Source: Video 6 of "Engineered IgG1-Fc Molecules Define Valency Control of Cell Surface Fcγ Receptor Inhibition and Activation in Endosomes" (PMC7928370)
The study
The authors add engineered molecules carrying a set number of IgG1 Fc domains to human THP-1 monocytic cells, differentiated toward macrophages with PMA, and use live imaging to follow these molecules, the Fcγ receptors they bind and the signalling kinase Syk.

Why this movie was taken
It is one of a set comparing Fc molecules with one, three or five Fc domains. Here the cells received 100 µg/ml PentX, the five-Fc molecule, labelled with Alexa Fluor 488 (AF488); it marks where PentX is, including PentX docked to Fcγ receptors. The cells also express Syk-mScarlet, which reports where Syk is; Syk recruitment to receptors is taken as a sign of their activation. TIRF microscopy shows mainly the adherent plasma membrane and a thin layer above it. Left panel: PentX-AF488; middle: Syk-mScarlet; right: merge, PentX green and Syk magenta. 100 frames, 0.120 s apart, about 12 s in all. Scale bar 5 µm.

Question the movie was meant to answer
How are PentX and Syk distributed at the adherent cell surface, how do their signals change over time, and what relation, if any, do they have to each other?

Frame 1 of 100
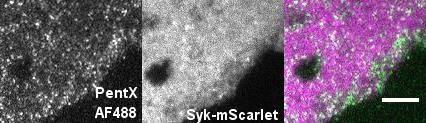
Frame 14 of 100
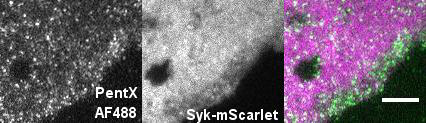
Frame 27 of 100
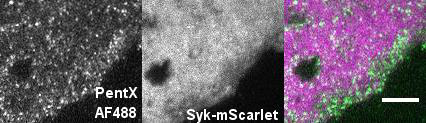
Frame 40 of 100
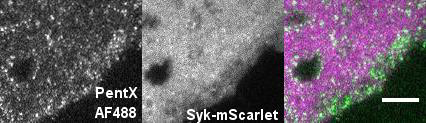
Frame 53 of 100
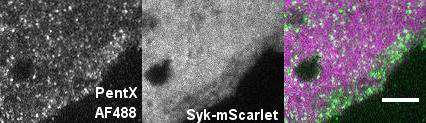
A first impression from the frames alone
Early marginal Syk spots fade in the first 2 s: bleaching of a bound Syk pool, or release?. Seen: in frames 1-6 several distinct Syk spots stand above the haze close to the margin. By about frames 14-20 most are gone or weak, while PentX there stays dense. The notes record that marginal Syk falls from about 62% to 57% of the interior level in the same first 1.6 s and then stays flat. Inference: a step that stops is not what uniform bleaching or steady edge thinning would give. TIRF light bleaches immobile, membrane-bound Syk fastest, because diffusing cytosolic Syk is replaced from above the TIRF layer. The spots may therefore be a small receptor-docked pool erased by the first exposures, so the weak PentX-Syk relation later in the movie could underestimate docking. Transient docking, vesicles or a settling edge are alternatives.

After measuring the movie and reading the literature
Syk spots fade when imaging begins
A few bright dots of the signalling protein Syk near one cell's edge dim within the first seconds of filming, and similar dimming in a cell given a single-Fc molecule suggests, but does not prove, that the imaging light rather than the five-Fc molecule is responsible.

What could not be tested comes first. No movie varies laser power, includes a dark pause, or uses free or SH2-disabled mScarlet, so the cause of the fade is inferred.

What is seen: in this one PentX cell a handful of Syk spots stand above the haze just inside the margin, stay in place over consecutive frames, and dim; the brightest does so without moving away. Short-lived spot signal at the margin is 4.9 times higher in the first 0.7 s than later (90% range 2.3-7.6), the highest of 14 time windows. Few spots carry it: only 11 of 25 marginal blocks are higher early. The haze ratio also falls, from 0.69 to 0.63, then stays level. The observation is confirmed, though the fade is gradual.

Is it receptor-docked Syk? With monomeric rFc the marginal spot signal falls 4.3-fold, in 32 of 39 blocks, and the haze ratio by 13%. With SIF1 it does not repeat: the marginal excess vanishes without three blocks, and similar signal returns later. So early marginal loss appears in 2 of 3 TIRF cells, which argues against a PentX-specific cause but does not show independence of Fc number. Bleaching at exposure onset is the likeliest inference, at about 55%. Chance or real release remains open, because step-like losses were too few to count usefully. The Fc channel shows a smaller early fall, and docked Syk on an IgG bilayer shows none, at different settings.

The reader's argument from a step that stops is not decisive. Taking the spots away leaves most of the step (8.6 of 9.7%), and bleaching balanced by resupply would also level off. PMC3415426 describes that balance for bound protein in general.

Anyone reading the grey panels should know that PentX and Syk are offset by about 6 pixels, roughly 0.85 µm, and that the merge is aligned differently. Comparing equal coordinates hides a weak PentX-Syk relation. With the offset corrected that relation is present in frames 11-20 but not detectable at the margin in frames 1-10. It may itself be bleed-through or shared membrane shape.

The source paper describes brief Syk bursts, excludes the edge from counting, and mentions bleaching; the figures opened show no time course of the fade. What remains is one more example of a known imaging effect, mainly a caution, and of low interest.

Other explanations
1. Early spots are PentX-docked Syk erased by light (first reader's version): about 8%. For: a weak PentX-Syk dynamic correlation exists at the true offset over the whole movie (0.061). Against: in frames 1-10 it is 0.022 at the margin and 0.084 in the lower stretch, within the spread of other offsets (sd 0.045, 0.077), although the test does detect it in frames 11-20 (0.106, 0.236; both peak exactly at the offset). The rFc cell fades too. The later correlation could be AF488 bleed-through or shared membrane shape: a bright SIF1 spot shows at about 45% of its height in the Syk channel.
2. Real release, or short visits that ended by chance: about 20%. For: few spots; the paper reports visits of about 1 s or less; SIF1 signal recurs later. Against: highest at movie start in both the PentX and rFc margins, with a parallel haze loss.
3. Syk-bearing vesicles leaving the TIRF layer: about 7%. Against: brightest spot dims in place.
4. Focus, TIRF-angle or edge settling: about 10%. For: frame 1 differs in both colours; AF488 spot signal also falls slightly. Against: outline, interior contrast and PentX marginal ratio nearly steady.

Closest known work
PMC3415426 (opened in passages) is nearest for mechanism: image capture bleaches bound protein more than a large free pool, and exchange then gives a steady state. It concerns FRAP models, not Syk or TIRF margins. PMC7928370 (source, opened in passages) is nearest for the system: brief Syk bursts in these cells, edge excluded, no early time course. PMC4789268 (opened in passages): TIRF of Syk at FcγR microclusters on IgG bilayers; larger clusters, no early bleaching in the passages read. PMC6271172 (abstract only, not opened): bleaching kinetics in membranes. Left as new: only this example of early marginal Syk loss in the PentX and rFc cells, a new instance of a known imaging effect if bleaching is right.

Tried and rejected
Clipping, duplicate frames, edge retraction and interior contrast change as causes. Spots as the cause of the haze step: opening leaves 8.6 of 9.7%. Zero-offset colocalisation discarded after the panel offset was found; PentX score at interior Syk spots goes from about -0.1 to 0.6-0.7 with the shift. A sharp 2 s cut-off: fading is gradual and some spots persist. Spot counting and step-up/step-down counting: too few events or mixed with static texture. A valency-independent marginal effect: not supported by SIF1. Video 3 as a bleaching control: settings not comparable.

